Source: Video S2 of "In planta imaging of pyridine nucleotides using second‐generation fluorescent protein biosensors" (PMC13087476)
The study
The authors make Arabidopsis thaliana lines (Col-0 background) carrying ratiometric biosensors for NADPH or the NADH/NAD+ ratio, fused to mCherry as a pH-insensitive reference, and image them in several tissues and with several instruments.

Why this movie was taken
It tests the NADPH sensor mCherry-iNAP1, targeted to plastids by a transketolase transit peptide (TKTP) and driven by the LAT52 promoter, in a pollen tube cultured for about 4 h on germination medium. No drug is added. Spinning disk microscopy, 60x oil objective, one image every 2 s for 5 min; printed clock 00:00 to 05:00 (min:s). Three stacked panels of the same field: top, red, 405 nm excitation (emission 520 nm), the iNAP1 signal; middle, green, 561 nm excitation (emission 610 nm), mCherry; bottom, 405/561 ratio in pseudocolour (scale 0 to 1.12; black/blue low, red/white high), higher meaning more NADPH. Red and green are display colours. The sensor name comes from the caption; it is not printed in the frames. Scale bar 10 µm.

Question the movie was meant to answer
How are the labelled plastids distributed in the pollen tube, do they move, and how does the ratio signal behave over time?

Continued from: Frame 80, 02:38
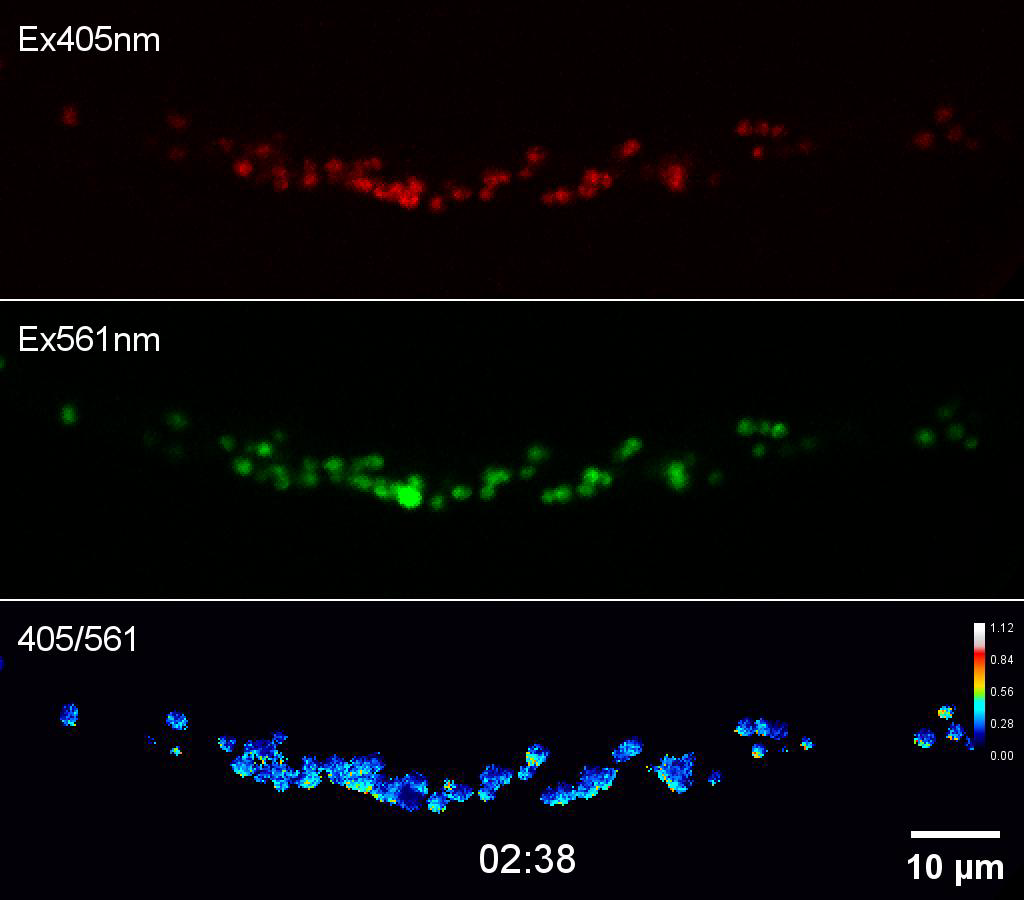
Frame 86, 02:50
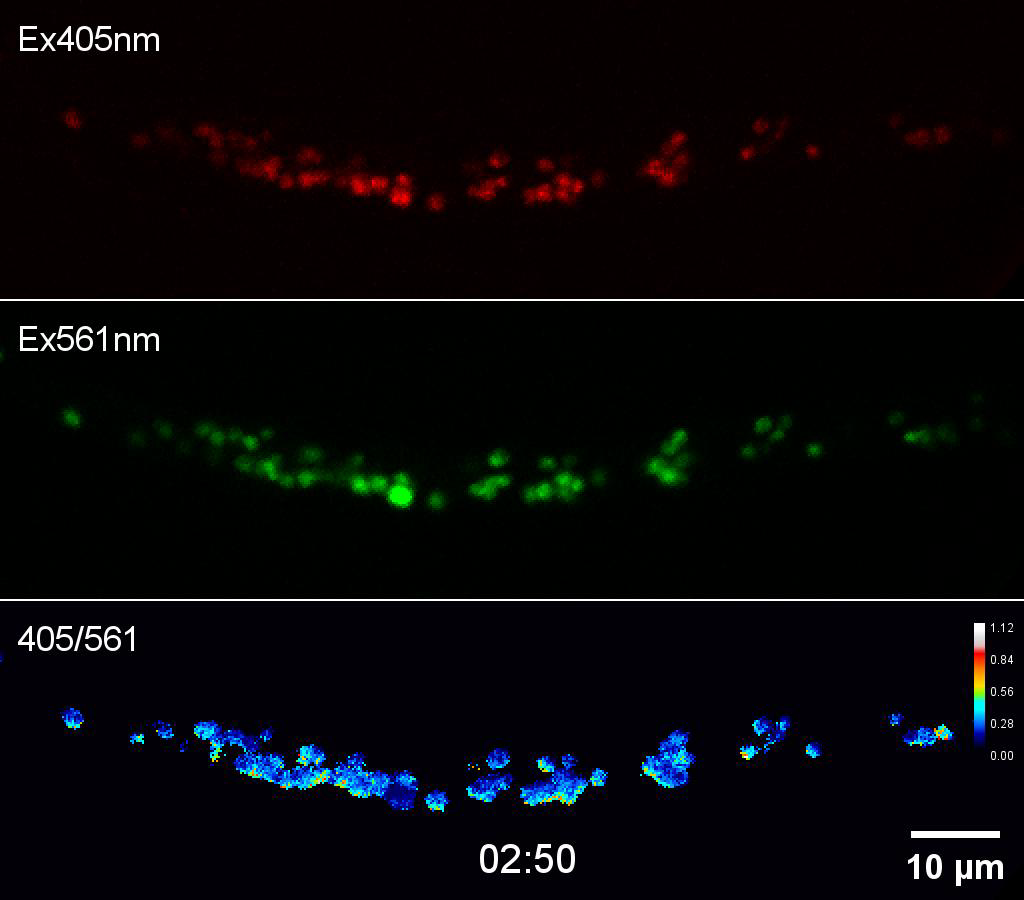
The pollen tube keeps sorting its plastids in opposite directions, now stretching one end of the file while packing another group together. Beyond the parked mCherry-bright body, an upper-side plastid pair moves outward about 5 µm at a fairly steady 0.4 µm/s and joins the next cluster. A lone plastid on that cluster's far side slips inward to meet it. The lower-side group instead creeps inward 1–2 µm.

My separate-lanes idea needs softening: two plastids part on the same side from about 02:44, one moving inward about 4 µm and the other outward about 2 µm. Oppositely oriented actin cables probably intermingle there, or plastids can switch between them. One small plastid beside the bright body stays put while its neighbour pulls away, so a gap reopens.

The bright body shifts only about 1 µm and stays low. Farther out, a faint plastid loses its high pixels as it sharpens, again pointing to weak signal or focus. Population plastid NADPH shows no sustained change.

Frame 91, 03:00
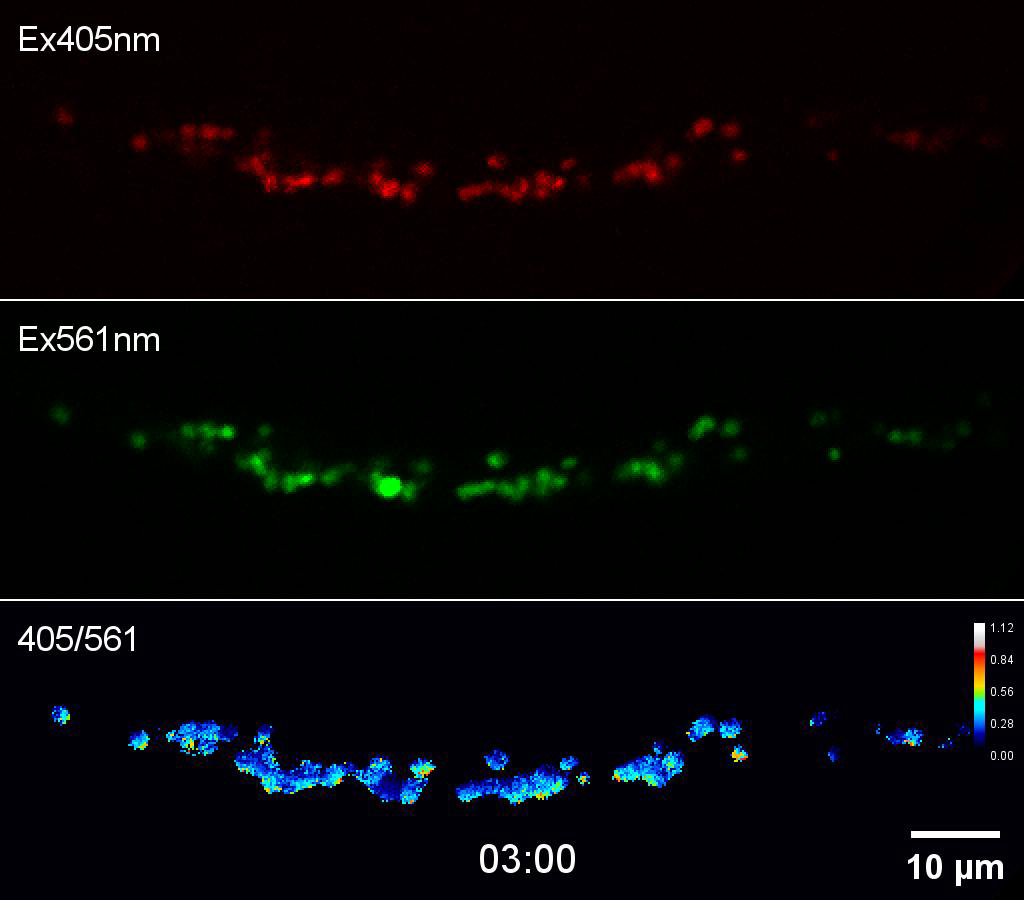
The pollen tube closes one plastid gap while stretching the clusters beyond it. The small plastid left behind at 02:50 moves about 3 µm and rejoins the mCherry-bright body, which creeps only 1–2 µm the same way. A dim plastid crosses from the next group at about 0.55 µm/s to arrive alongside. Its former group shifts about 2 µm and fuses with its neighbour, while a plastid on the upper side barely moves, so tethering or separate cable engagement still fits better than bulk flow.

Farther out, one cluster is drawn apart: upper-side plastids go outward and lower-side ones inward, each about 3–4 µm. The outward pair is met by another upper-side plastid coming inward about 5 µm, while its former neighbour heads outward. Opposite polarities thus probably coexist even on one side.

The bright body stays low. The gap-crossing plastid and a slow outer one both stay relatively high, but their dim mCherry makes elevated NADPH uncertain. The population ratio shows no sustained shift.

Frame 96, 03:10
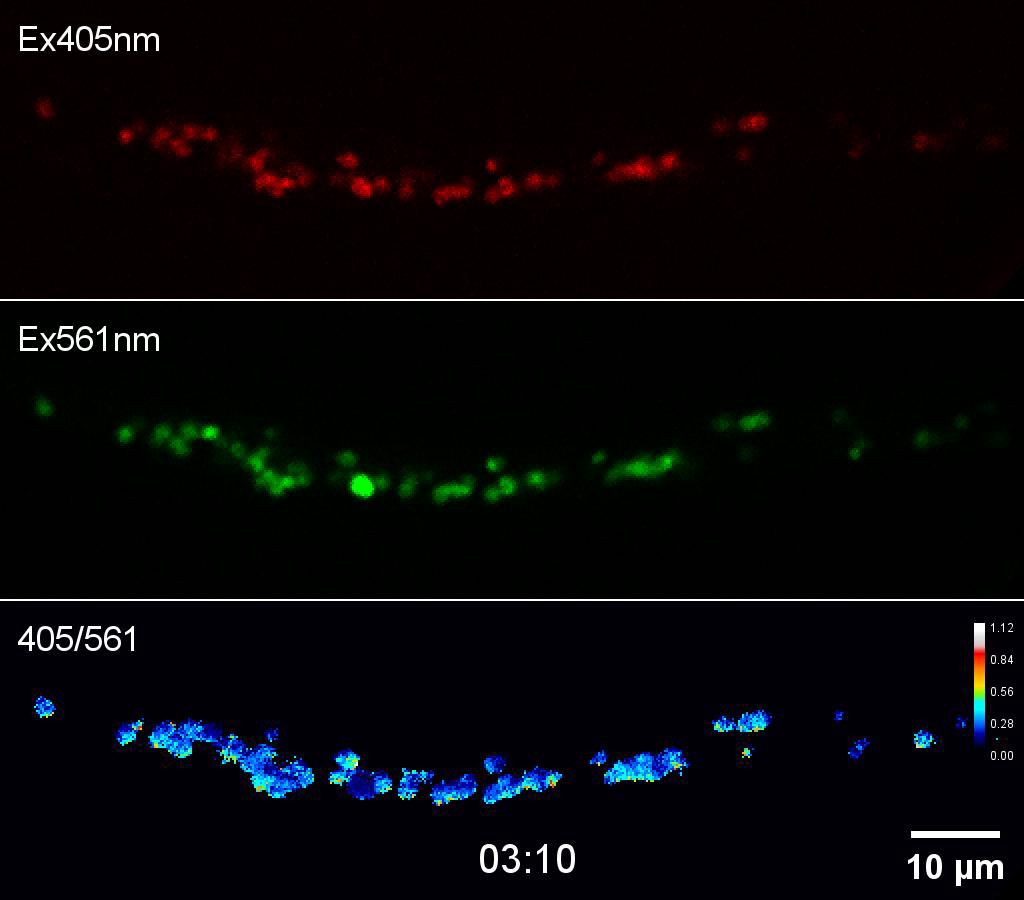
The pollen tube is now spreading its plastid file from the middle, with most plastids on each side travelling toward their own end, although local traffic remains two-way. The large mCherry-bright body resumes, moving about 3 µm in 8 s and then pausing, while the dim gap-crossing plastid overtakes it on the upper side, covering about 8–9 µm at a fairly steady 0.8–0.9 µm/s. Shared bulk flow alone cannot easily explain that mismatch, so a different cable, better motor engagement or less tethering probably frees the faster plastid. Behind them, one cluster splits, while a lone plastid crosses the next gap the opposite way at about 0.3 µm/s.

Farther out, the outward pair and incoming upper-side plastid merge and separate again; their brightness suggests that they passed each other, so opposing routes do not block traffic.

The overtaking plastid keeps its higher ratio and the bright body its low one, so these values travel with individual plastids, though sensor imbalance or weak mCherry still limits an NADPH reading. The population ratio holds steady.

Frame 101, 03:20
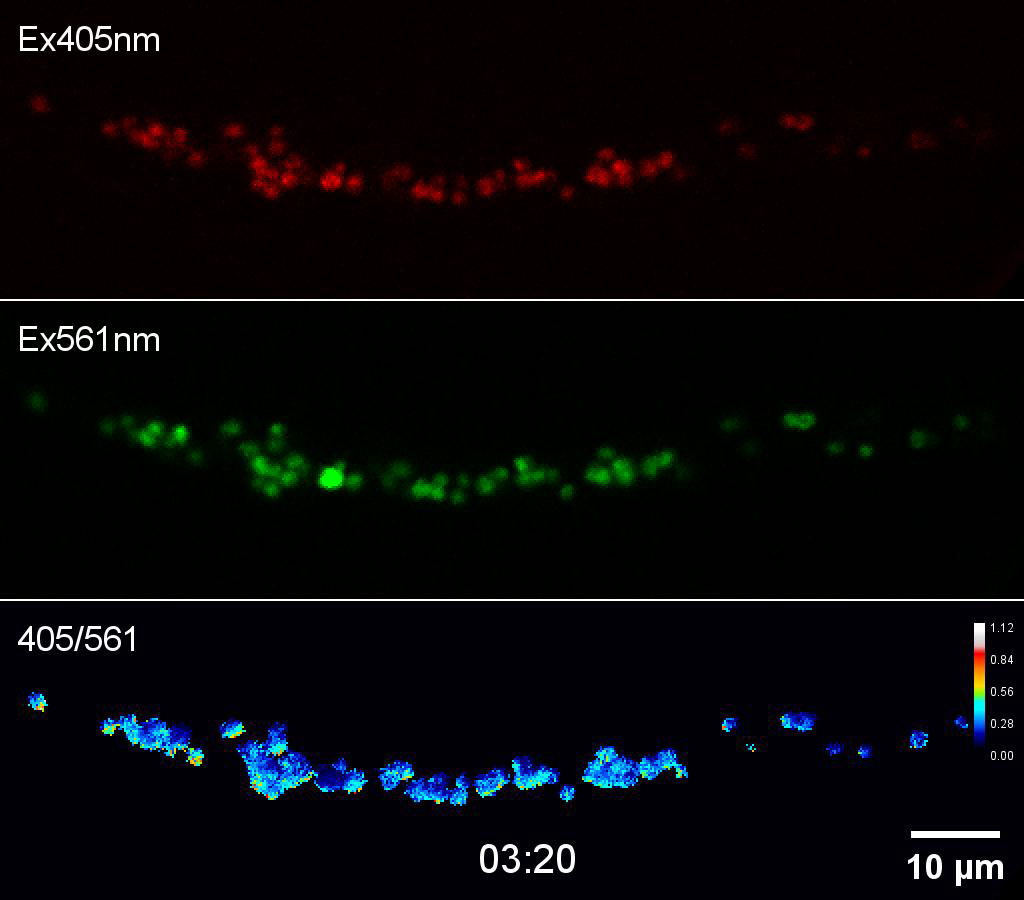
The pollen tube keeps pulling plastids away from the file's middle, and the plastid that overtook the large mCherry-bright body now speeds up. It covers nearly 13 µm in 10 s, rising from about 0.8 to at least 1.5 µm/s, and passes a stationary plastid within roughly 2 µm of its path. A sharp contrast over so short a distance again argues against shared bulk flow; better motor engagement or a less obstructed actin cable is likely.

The bright body also resumes, reaching about 0.5 µm/s with a smaller plastid trailing it. Farther out, a small mCherry-bright plastid travels about 3 µm the same way. On the other side, a pair moves about 5 µm toward the opposite end, while a lone plastid leaves the large cluster inward at about 0.6 µm/s.

The runner holds a ratio near 0.35 as it accelerates, above the 0.25–0.3 typical of its neighbours. A few high pixels appear at its fastest, but the whole plastid does not read higher, so displacement between exposures is not the source of the difference. The large body and the small mCherry-bright plastid remain low, and the population shows no sustained shift.

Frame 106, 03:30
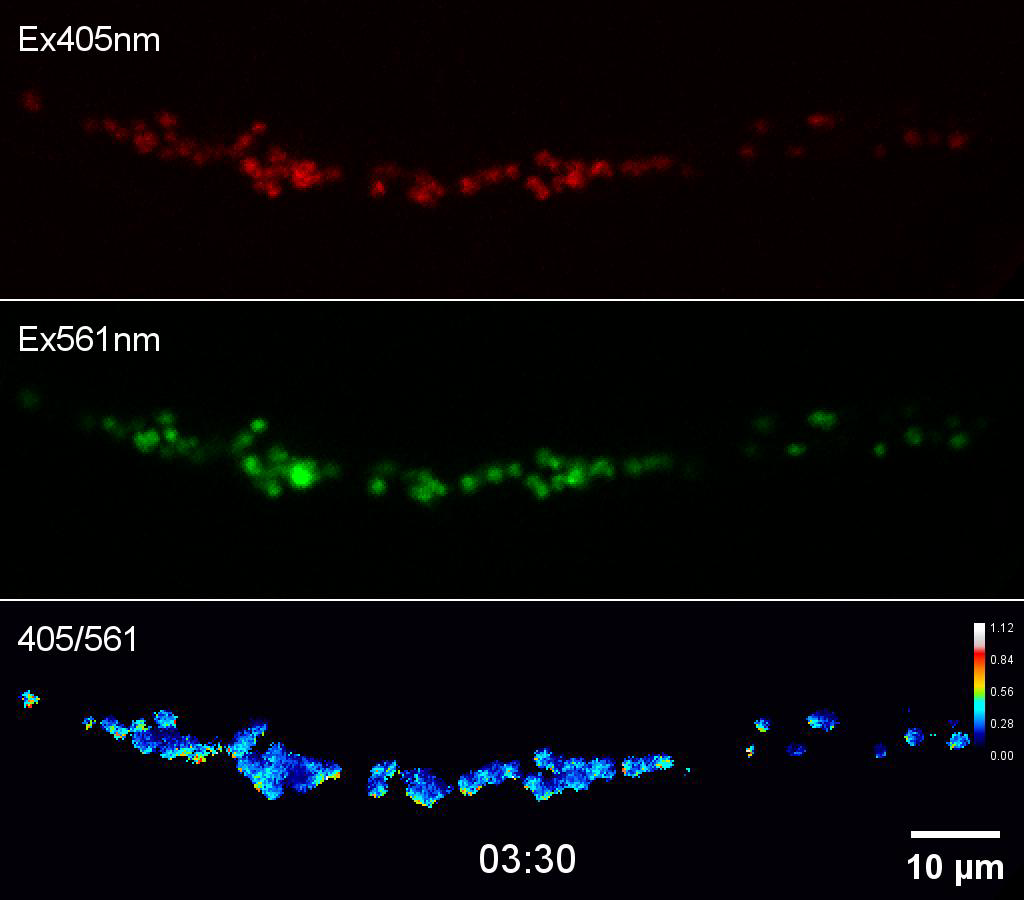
The pollen tube brakes its fast plastid, the run-and-stall behaviour expected if motor engagement is set plastid by plastid. The same upper-side runner covers another 7–8 µm, slowing steadily from roughly 1.4 to 0.3–0.5 µm/s as it reaches the outer cluster. The plastid it passed stays behind and shifts less than 2 µm. Loss of motor engagement, crowding or a tether at the cluster could each act as the brake. The large mCherry-bright body keeps a steady 0.3 µm/s and merges with the group ahead.

Across the mid-file gap, the large cluster reverses the spreading seen earlier: its brightest plastid moves inward about 4 µm in 6 s, and the lone plastid ahead is absorbed. Farther out, two plastids part, one running inward about 4 µm beneath a pair moving outward.

The runner keeps its ratio near 0.35 while it slows, so this value depends neither on speed nor on position along the tube, though dim mCherry still limits an NADPH reading. The bright body stays low among higher-ratio neighbours, and population plastid NADPH shows no sustained change.

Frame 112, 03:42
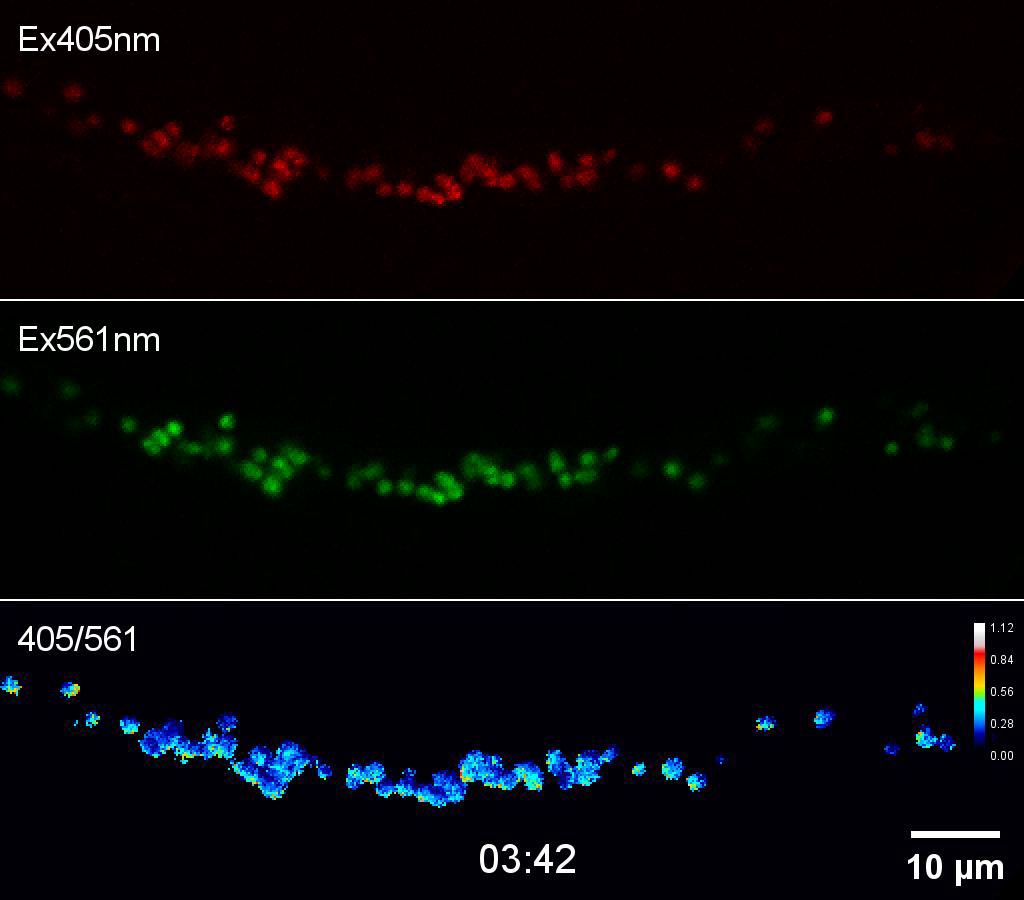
The pollen tube loses sight of its large mCherry-bright body: it creeps outward at about 0.3 µm/s, then dims within roughly 6 s and is indistinguishable by 03:42. Its neighbours stay visible, so photobleaching or whole-field defocus is unlikely. It probably moved out of the focal plane, though rupture or sensor loss cannot be excluded. Its low-ratio patch goes with it, tying that value to the body rather than the location.

Run-and-stall traffic continues around it. The upper-side runner that had just braked sets off again, travelling about 11 µm outward and accelerating from roughly 0.5 to 1.3 µm/s. It has now run, slowed and run again in one direction, as expected if a single plastid repeatedly engages its cable. Across the file, a lower-side plastid runs about 8 µm inward at 0.7 µm/s past two nearly stationary ones, again favouring individual cable engagement over bulk flow. Mid-file, plastids string out across one gap at about 0.5 µm/s, while the large cluster loosens into subgroups.

The remaining plastids mostly keep their earlier ratios, so plastid NADPH shows no detectable population shift.

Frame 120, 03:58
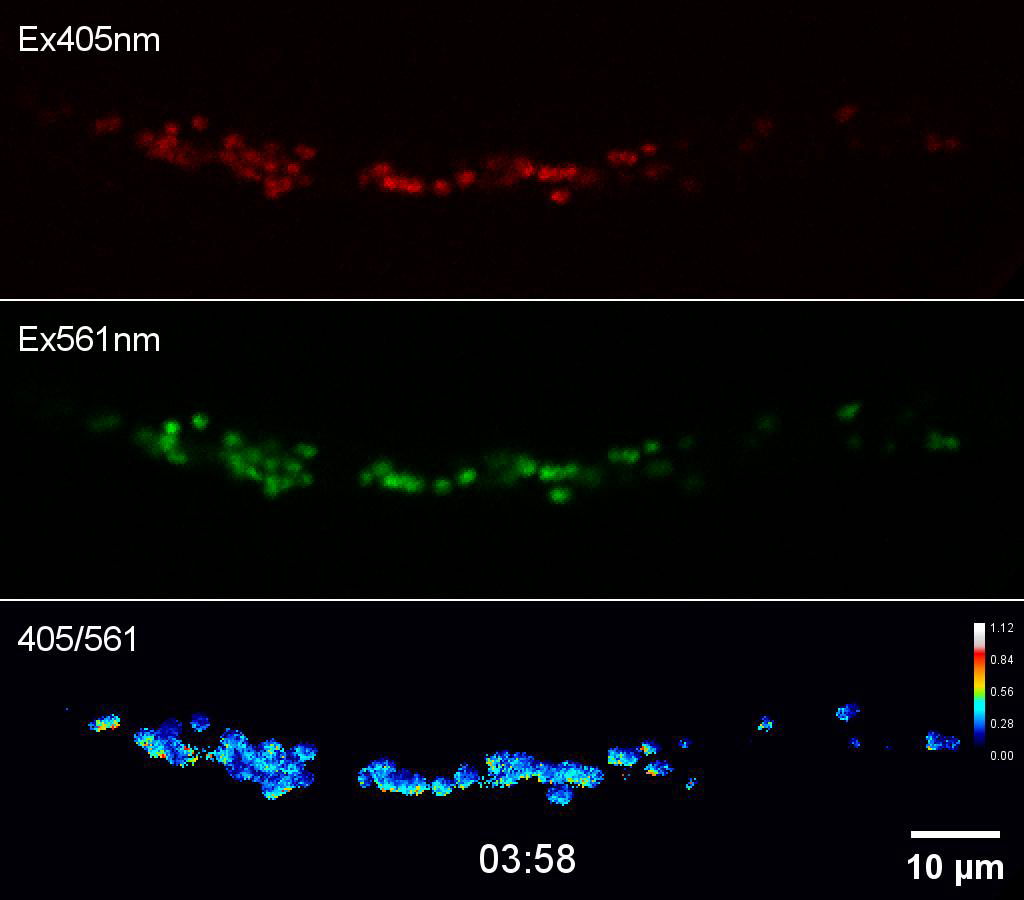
The pollen tube reopens a mid-file gap while sending one plastid on a fast inward run, so local pauses still alternate with transport. Near the file's outer end, a lone plastid barely moves until 03:48, then covers about 10–11 µm in 8 s (roughly 1.3 µm/s) before slowing below the central cluster. It passes under upper-side plastids drifting outward only about 4 µm over the whole interval. Independent attachment to oppositely oriented actin cables explains this better than shared flow, although neither motors nor actin are labelled.

Mid-file, a lower-side group shifts inward about 4 µm and compacts, while a clear gap of about 5 µm separates it from the neighbouring cluster, which scarcely moves. At that cluster's far end, the upper-side plastid that was accelerating outward leaves the field.

The large mCherry-bright body has not recognizably returned. The inward runner keeps a low-to-middle ratio through its pause, sprint and slowdown, so fast transport brings no detectable NADPH change; the population ratio also holds steady.

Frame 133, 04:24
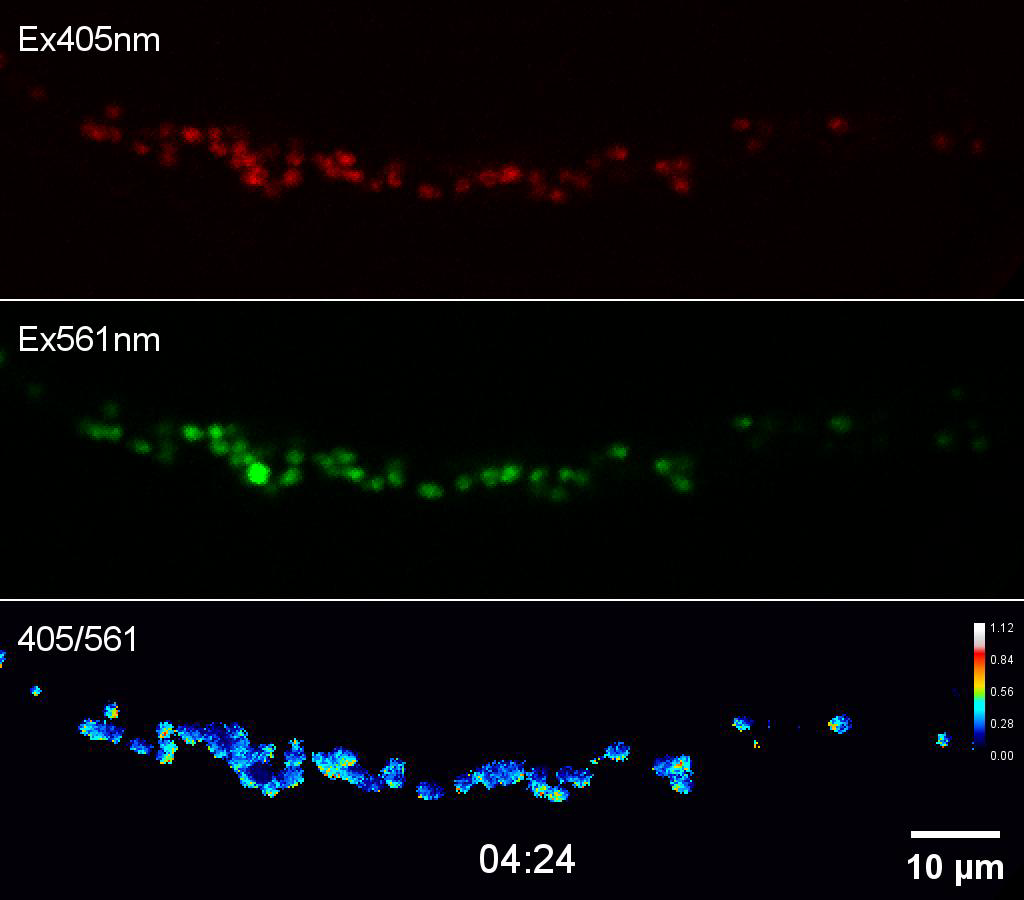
The pollen tube brings its large mCherry-bright body back into view, which settles the earlier doubt: it most likely left the focal plane rather than rupturing or losing sensor. A low-ratio patch shows faintly at 04:02. By 04:06 the body is bright inside the cluster near where it was lost, without having travelled in along the file. It shifts about 1.5 µm by 04:12, then parks, still low in ratio. Its identity rests on brightness and ratio, not continuous tracking.

Around it, the neighbouring group's leading edge crosses the mid-file gap at roughly 0.2 µm/s while stringing out. The fast inward runner from before covers another 5–6 µm at about 0.7 µm/s, slows, then becomes hard to distinguish from its neighbours. Farther out, a small group becomes separated by a new gap. Gaps therefore keep closing and reopening as plastids move independently, probably through intermittent myosin–actin engagement, while the population ratio shows no sustained shift.

